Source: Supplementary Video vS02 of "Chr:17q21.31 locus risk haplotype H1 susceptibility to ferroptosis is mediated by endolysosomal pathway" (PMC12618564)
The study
The authors make neurons from human iPSC-derived neural progenitors (NGN2-induced) of healthy donors carrying the H1 or H2 haplotype of the chr:17q21.31 (MAPT) locus. They culture them for weeks with or without antioxidants, as a model of mild chronic oxidative stress, and compare the haplotypes.

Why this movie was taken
It is one of four matched time-lapses (H1 and H2, each with and without antioxidants). This one shows live day 8 neurons of the H1 line diku after 5 weeks without antioxidants. Calcein-AM, a dye for live cells used here to show cell bodies and axons, is displayed in white on black. Single panel, spinning disk confocal, one frame every 20 min for 5 h (16 frames). The printed clock runs from 00:00 to 05:00 and is labelled "min", but the paper states 5 h, so it appears to read hours:minutes. The scale bar is 100 pixels; its size in µm is not given.

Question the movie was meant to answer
Do the axons and cell bodies of these neurons change in shape or integrity over 5 h, and if so how, where and when?

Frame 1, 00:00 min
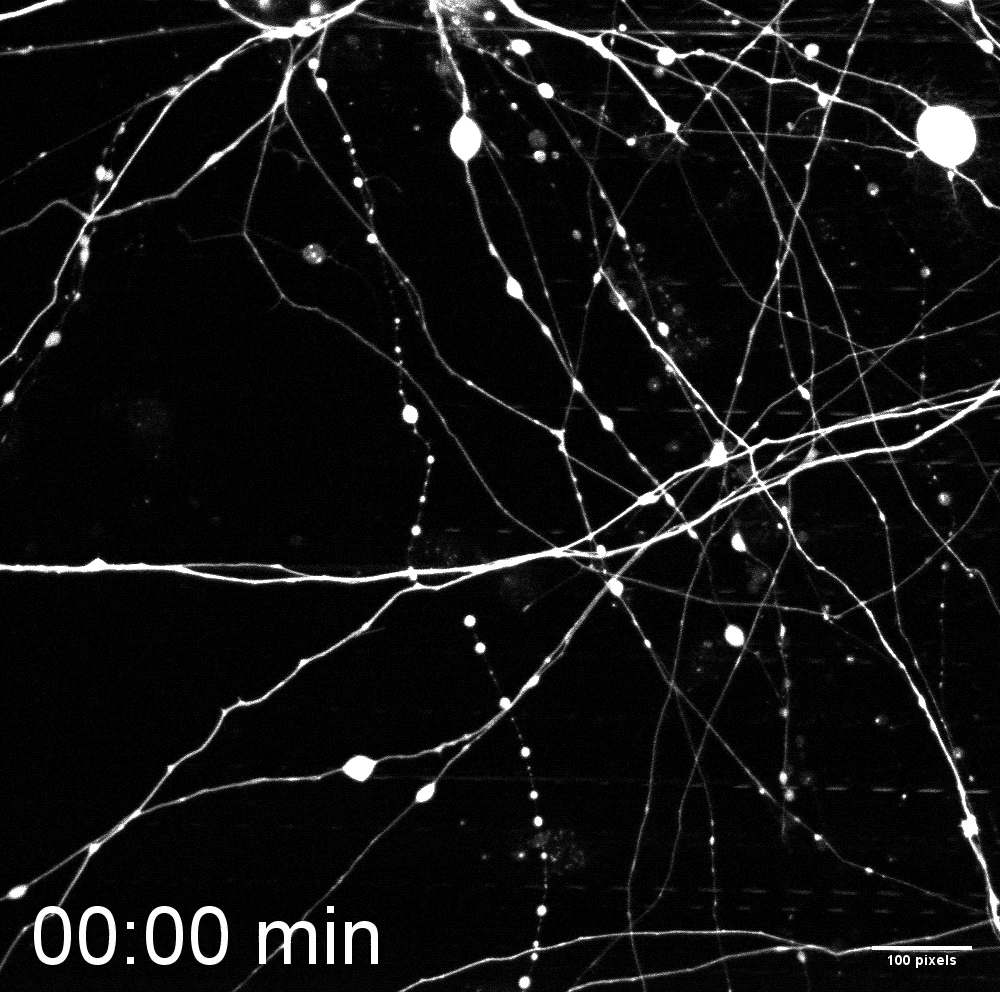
These are young human neurons, induced from progenitors with NGN2, whose cell bodies send long, thin axons across the dish. Such axons normally rely on continuous microtubule tracks, stabilised partly by tau (the MAPT product), and on mitochondrial ATP to move cargo and hold ion balance. Without antioxidants, mild oxidative load can strain both, and the movie asks whether axons and cell bodies stay intact over 5 h. Calcein reports esterase activity and a membrane tight enough to hold the dye, so it fills living cytoplasm but does not show the cytoskeleton or transport directly.

The network is already mixed at the start. Many axons are smooth and continuous, including the thick bundles crossing the centre, and a large rounded cell body at the upper right holds dye strongly. Other axons carry spindle-shaped swellings along an unbroken shaft, probably where cargo or fluid has accumulated, though the largest could be small cell bodies. A few axons, such as the one below the central bundle, are rows of round beads joined by very faint or invisible links, which suggests advanced beading or fragmentation, with the beads still sealed enough to keep calcein. Dim round bodies nearby are probably remnants of earlier degeneration. One frame cannot show whether the swellings are stable, reversible or progressing, nor that oxidation caused them.

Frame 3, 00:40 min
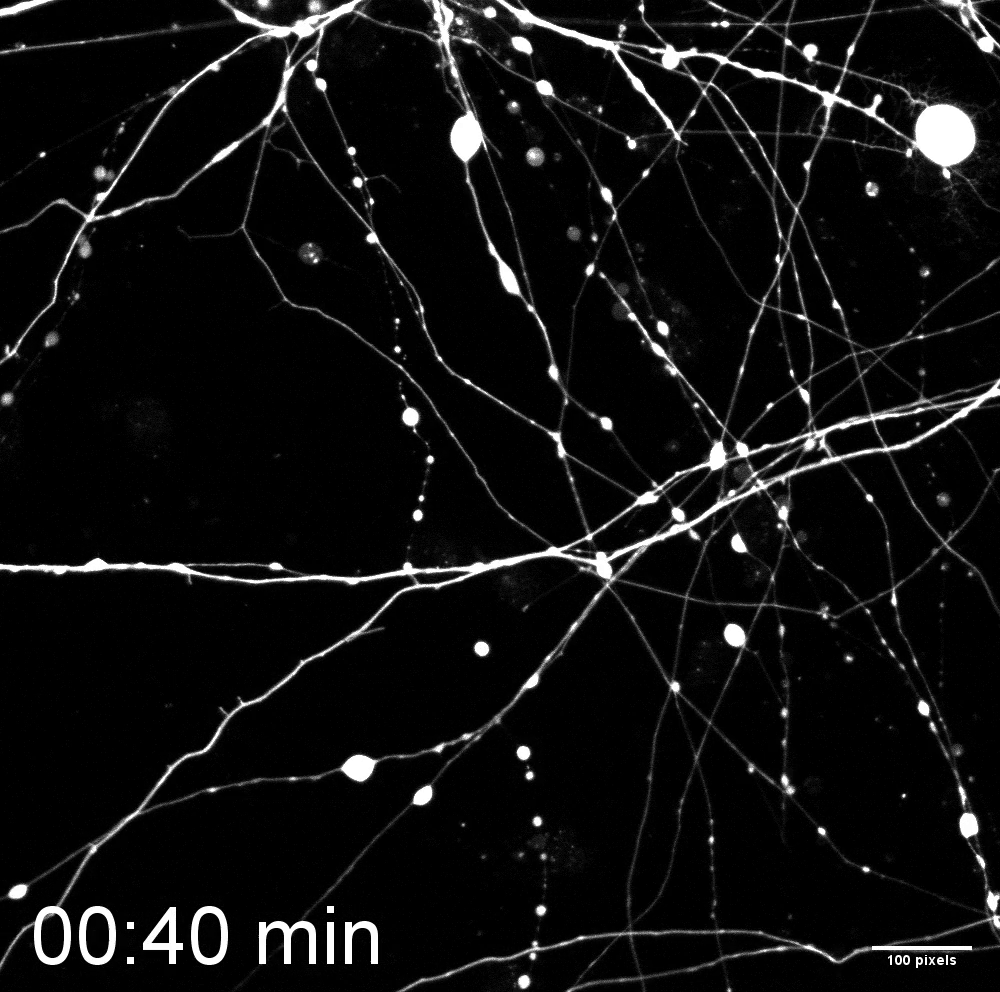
Several axons remodel within 40 minutes while others hold steady, so damage is progressing axon by axon. The clearest case is the long axon that crosses the central bundle and descends to the right. It begins largely smooth and thick, then its far stretch thins and beads in the first 20 minutes, with the stretch above the bundle following by 00:40. Cytoplasm probably gathers into swellings as microtubule support fails or membrane tension rises.

Swellings also move: one just below the bundle shifts up and joins its neighbour. In the bead chain below, the two end beads become one larger bead by 00:20, suggesting that invisible links still joined them. At upper left, a row of beads dims while nearby axons do not, so those remnants are probably losing membrane integrity.

The large rounded cell body stays bright and the same size, though its signal is clipped, so a partial dye loss would not show. Its bright lower process dims to a faint, short thread between 00:20 and 00:40, consistent with draining or retraction. The central bundle stays continuous. None of this identifies oxidation as the cause.

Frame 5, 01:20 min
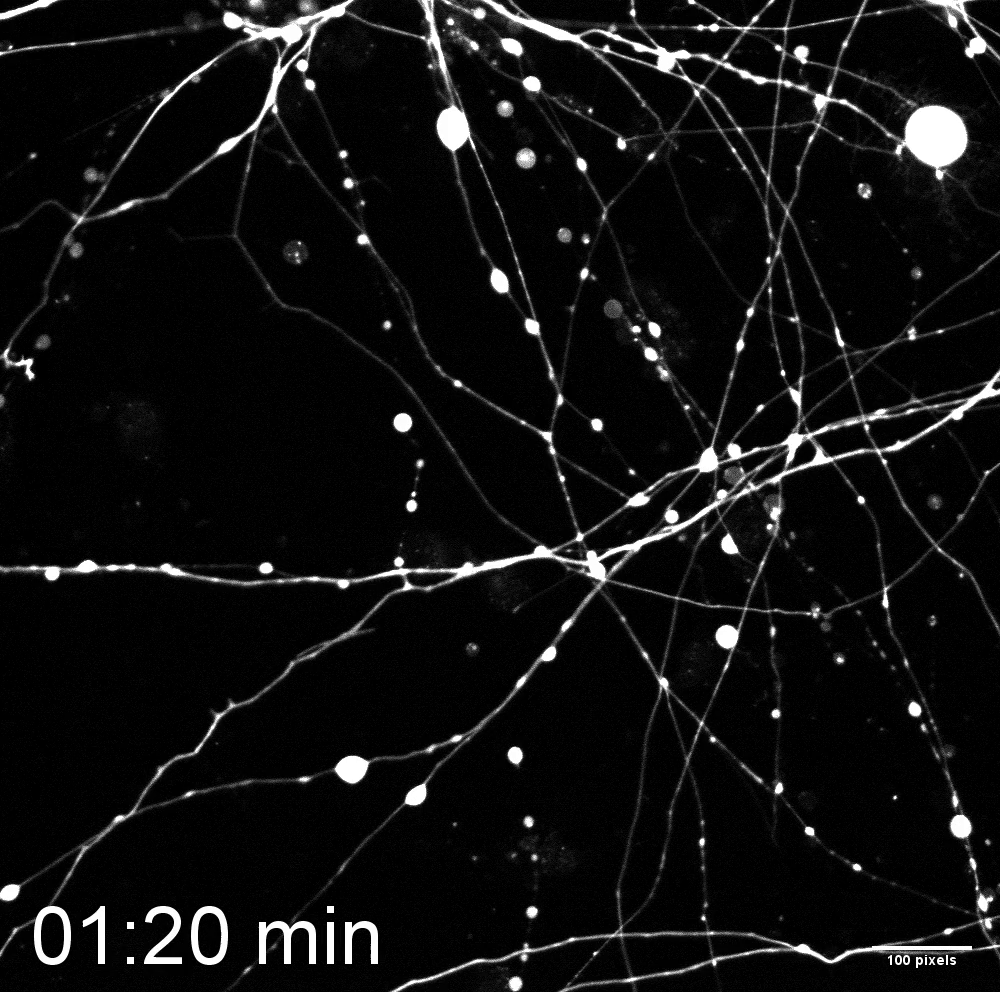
Beaded axons are now coming apart, and one sealed bead fails outright. Above the central bundle, an axon that was still a linked string at 00:40 breaks up, and by 01:20 its upper stretch is mostly isolated beads. Below the bundle, a lone bright bead loses nearly all its calcein by 01:00 and stays dim, while its neighbours remain bright. That points to a sudden membrane leak rather than bleaching. In the chain beside it, the top two beads merge into a teardrop and then round up, so cytoplasm was still flowing through a thin link.

A thick process near the top thins and dims by 01:00, probably by retracting or draining. The central bundle remains continuous, but its left half carries rounder swellings, possibly an early stage of beading. At the left edge, an axon puts out a branched tip, which could be new growth or a recoiling end. The large cell body keeps its dye, so the clearest failure remains in the axons.

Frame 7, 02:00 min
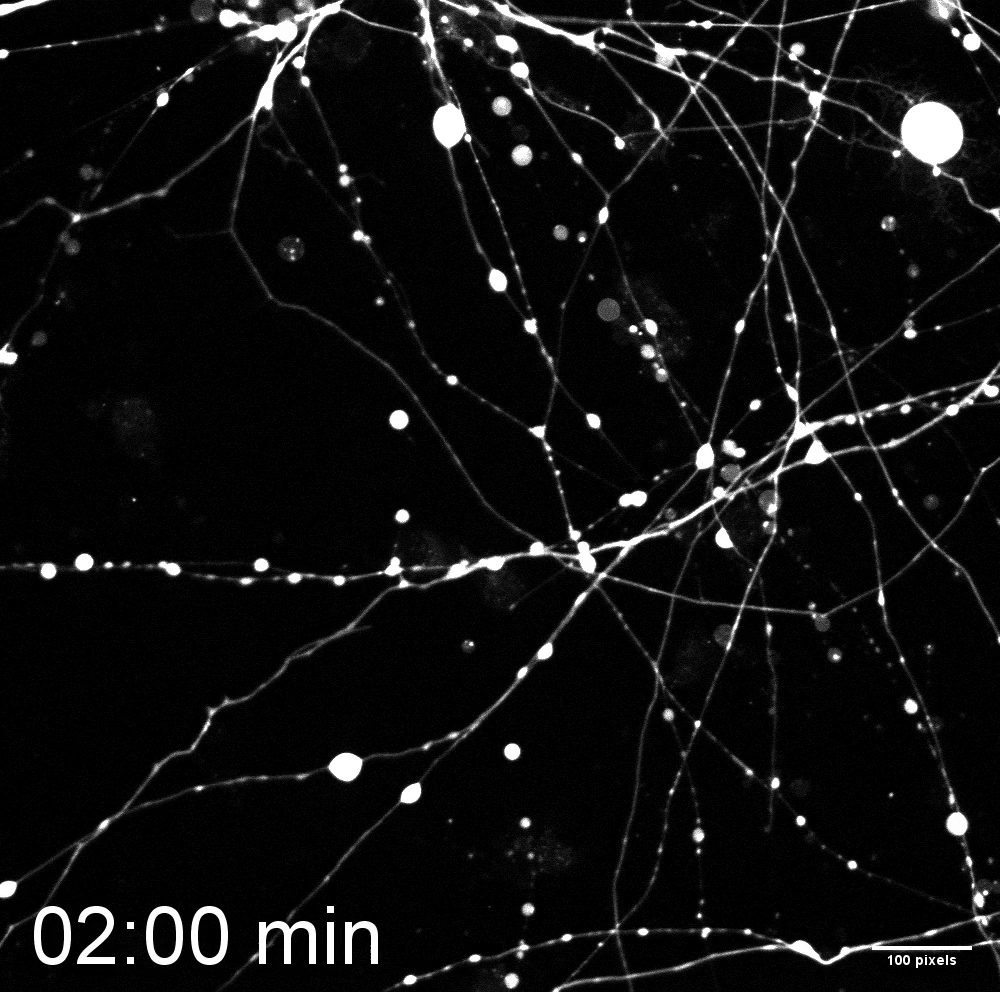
Beading now reaches the thick central bundle, so large-calibre axons are failing too. Its left arm was mostly continuous at 01:20, swells unevenly by 01:40, and by 02:00 is a row of round beads on thin links. This bears out the early beading suspected earlier. The upper strand on the right and the long axon along the bottom bead over the same interval. A side strand just above the bundle goes further: it thins and breaks up by 01:40, and its swelling becomes two rounded beads. Calcein probably marks cytoplasm pooling as microtubule support is lost.

Two more bright beads leak abruptly, one beside the bundle by 01:40 and a larger one below it by 02:00, leaving dim ghosts while neighbours stay bright. The branched tip at the left edge collapses into a compact blob, favouring recoil over growth.

The large cell body keeps its dye and again shows a bright lower process, so the earlier loss may have been temporary drainage or a focus shift. Several axons stay smooth, so the damage remains selective.

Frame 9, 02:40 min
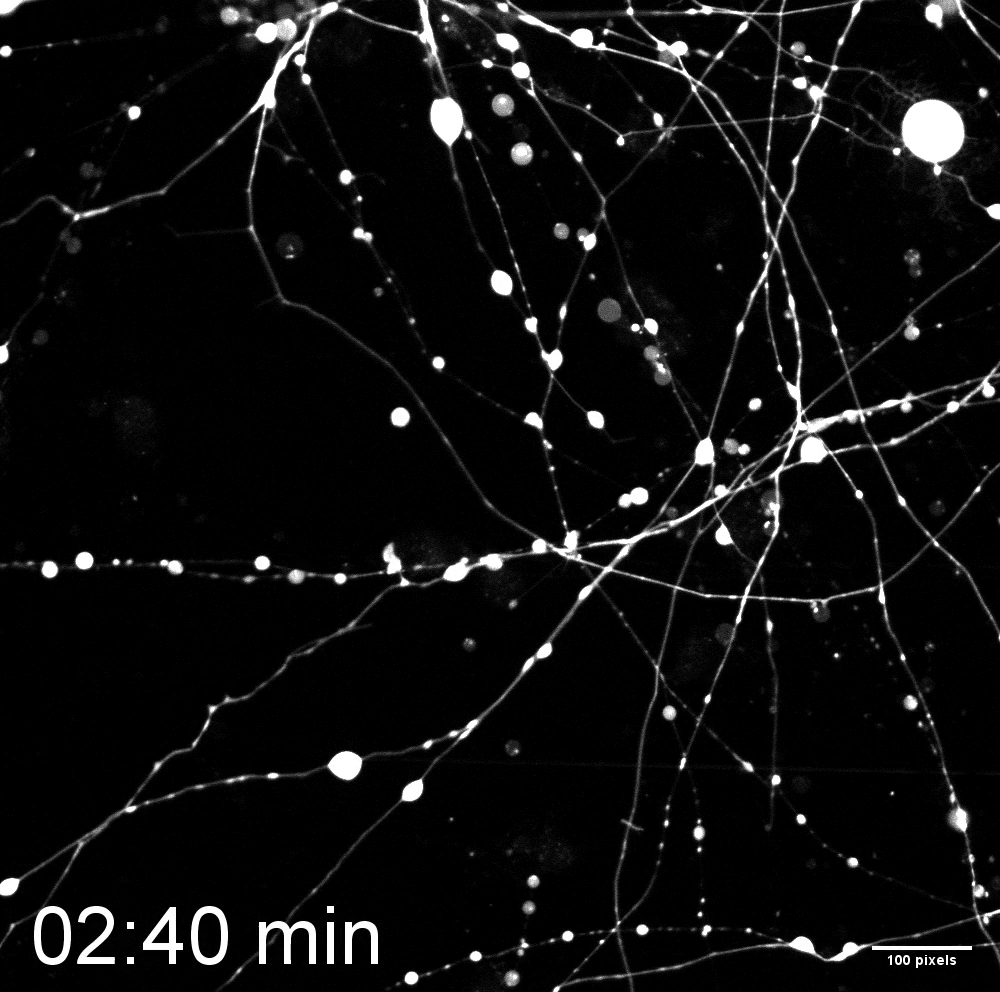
The beaded axons keep their swellings mobile while individual beads continue to fail. On the axon meeting the bundle from above, a swelling doubles the node by 02:20; by 02:40 the node is single and a bright swelling sits farther up the shaft. It probably slid through a thin connection, although a different swelling could have formed there. A seemingly isolated bead above the bundle's left arm reaches the bundle by 02:40, and one in the lower chain closes on its neighbour. Such directed movement suggests invisible tethers under tension, so some "fragments" may still be attached.

A lone bead below the bundle loses its calcein by 02:20, leaving a ghost. A large bead on the lower-right axon turns hazy by 02:40, probably starting to leak.

The bundle's left arm keeps its beads nearly in place, with no recovery. The smooth axon descending from the upper left shifts sideways without beading, and a side axon straightens, consistent with tension in the network. The large cell body is unchanged.

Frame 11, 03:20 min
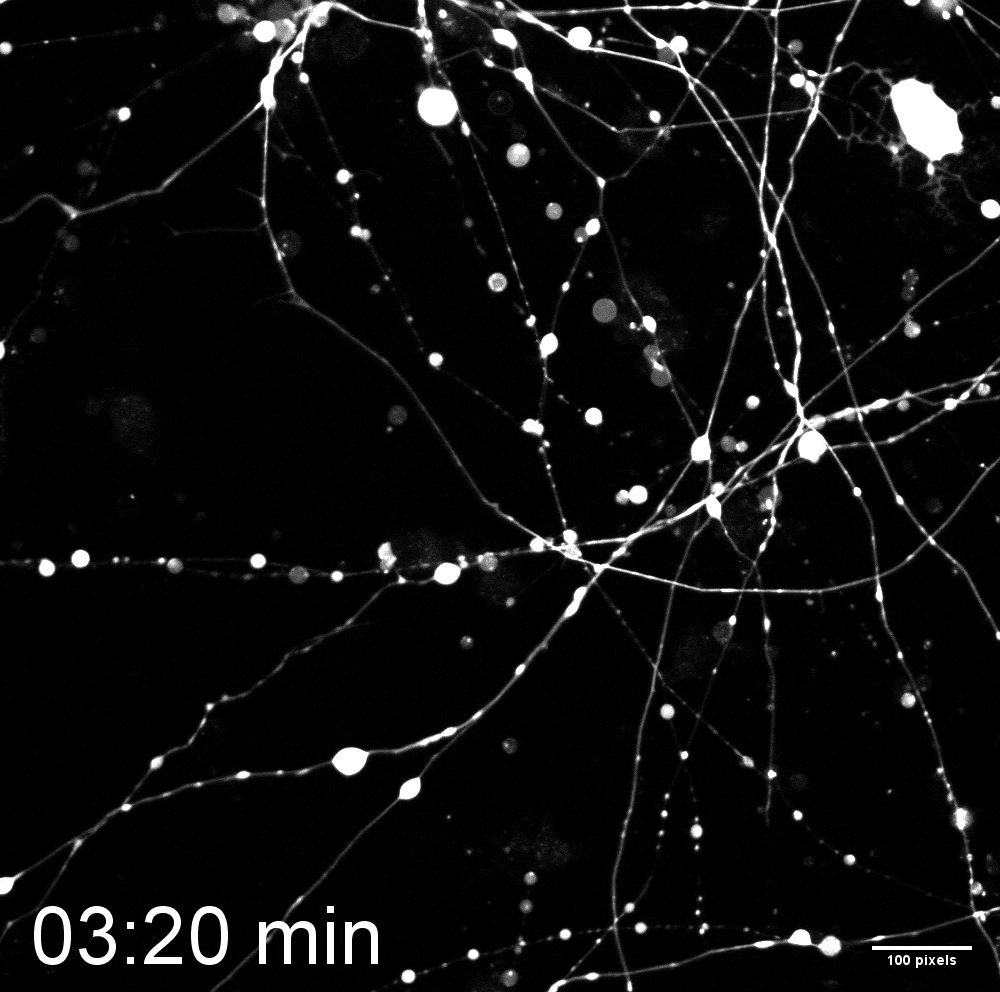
Severing now follows beading within one interval. The axon at upper left with the very large swelling still had an unbroken shaft at 02:40. By 03:20 that shaft is faint fragments, the swelling has rounded into a sphere and the bead below it is hazy, so the membrane probably pinched off and the lower piece began to leak. A side branch nearby breaks up too, as does a long axon descending from the bundle. In the bundle's left arm, one bead that was just turning hazy at 02:40 is a ghost by 03:20 and two others dim, while their neighbours stay bright. A lone bead left of centre also drops abruptly to a ghost by 03:00.

The large cell body changes shape abruptly. Spherical until 03:00, it is elongated and angular by 03:20, with an outline covering about a quarter more area and brighter branched processes along the fine fringe already faintly present. It probably flattened and re-spread, pushing dye-filled cytoplasm outward; the larger outline argues against simple shrinkage, though a focus shift could contribute. Its still-bright calcein argues against rupture. Other axons, including the lower left pair, remain continuous.

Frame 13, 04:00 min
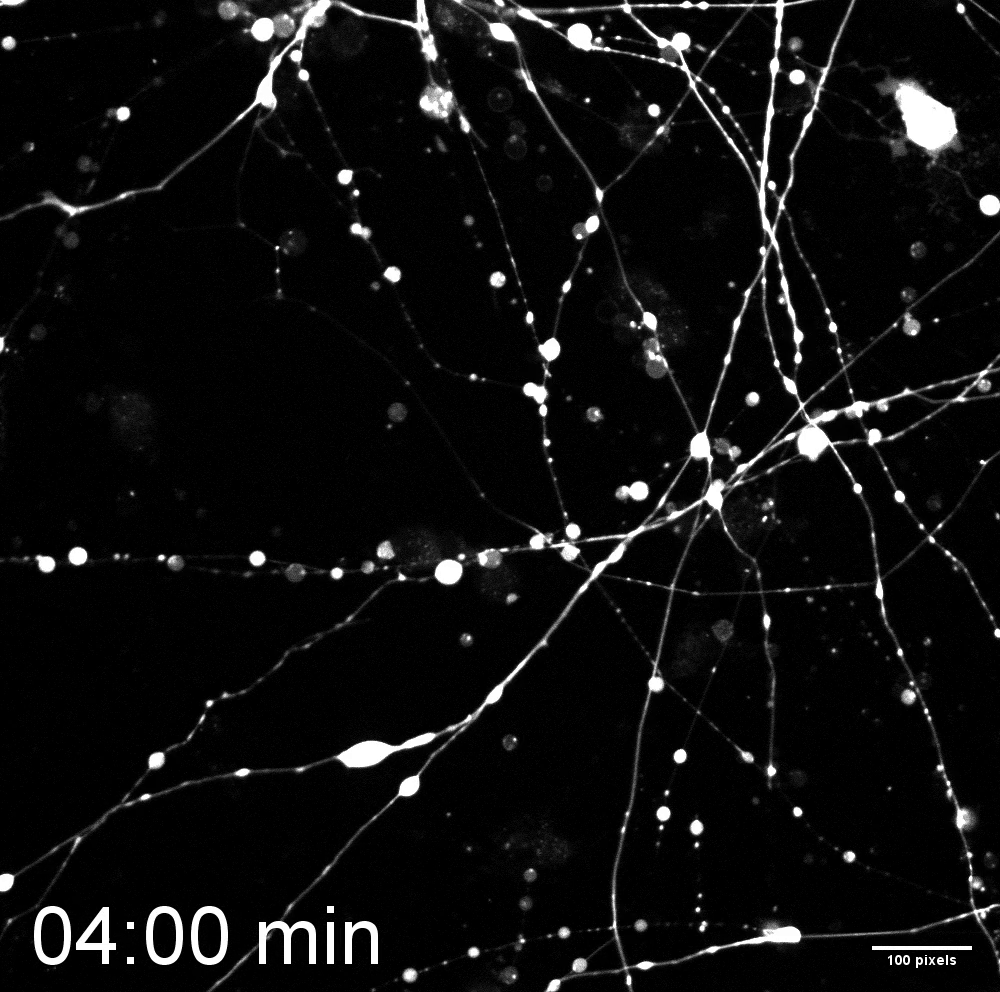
An axon that had resisted beading now fails mainly by losing its calcein. The smooth axon descending from the upper left thins and dims by 03:40 and is a faint, kinked thread with few beads by 04:00. Its apparent continuation beyond the bundle dims later, leaving small beads on a thin link. That sequence suggests draining or leakage spreading along the axon, perhaps after a break. The node at its top and the other branch there stay bright.

The severed giant swelling is mottled by 03:40 and smaller and granular by 04:00, so the sealed sphere has probably ruptured. Several lone beads fade too, some to faint rings that suggest an emptied membrane. Where a beaded strand leaves the right part of the bundle, it breaks and its connection downward is reduced to a faint thread.

Elsewhere, cytoplasm still flows: two beads on the bottom axon fuse, and the large lower-left swelling stretches toward the bundle.

The large cell body loses about 30% of its outline area from 03:20 to 04:00; its fine branches fade while hazy sheets appear at its edge. Any re-spreading was therefore brief, although the soma remains far brighter than the leaked beads.

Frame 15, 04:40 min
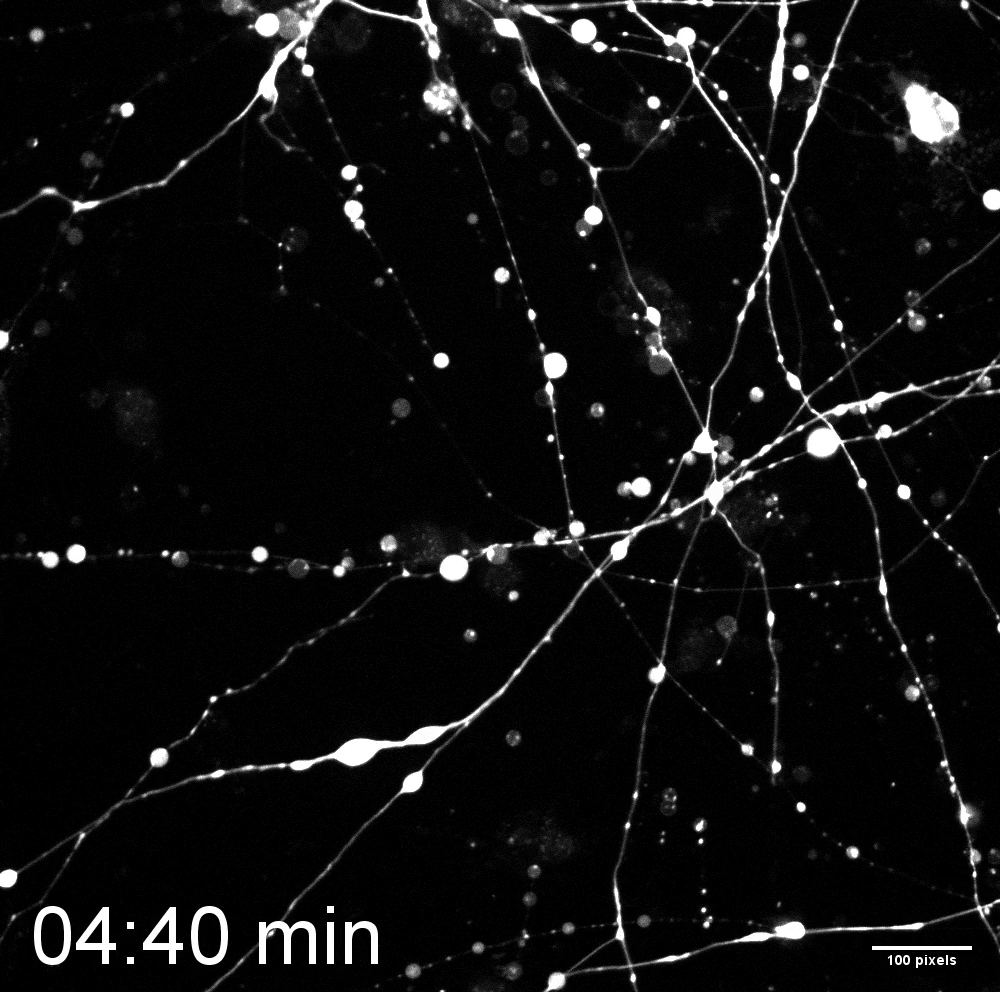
Broken links now let axon pieces recoil, while cytoplasm still surges through axons that remain open. The beaded strand reaching the node above the bundle's left arm detaches by 04:20. Its free end gathers into a bead that enlarges by 04:40, as expected when membrane tension is released. A second branch, which joins the swelling just above that node, also disappears; its last bead is taken up and that swelling enlarges. The rounded bead at the node itself leaks to a ghost by 04:40.

Below the bundle, a faint thread ends short by 04:40, and the bead it led to is gone. Two dim ghosts lie farther down, so the bead probably recoiled onto its neighbour and both leaked. Another bead beside the bundle leaks by 04:20.

On the right, a beaded axon drains to a faint thread while a large spindle forms higher on its shaft, suggesting upward flow. In the lower-left axon, a large spindle appears nearer the bundle at 04:20, then one lies beside the main swelling at 04:40, possibly the same cytoplasm moving back.

The large cell body shrinks further and develops dark pockets by 04:20, possibly vacuoles. Parts of it are no longer clipped, so it is losing signal relative to the rest of the network, through leakage or thinning, though it is not a ghost.

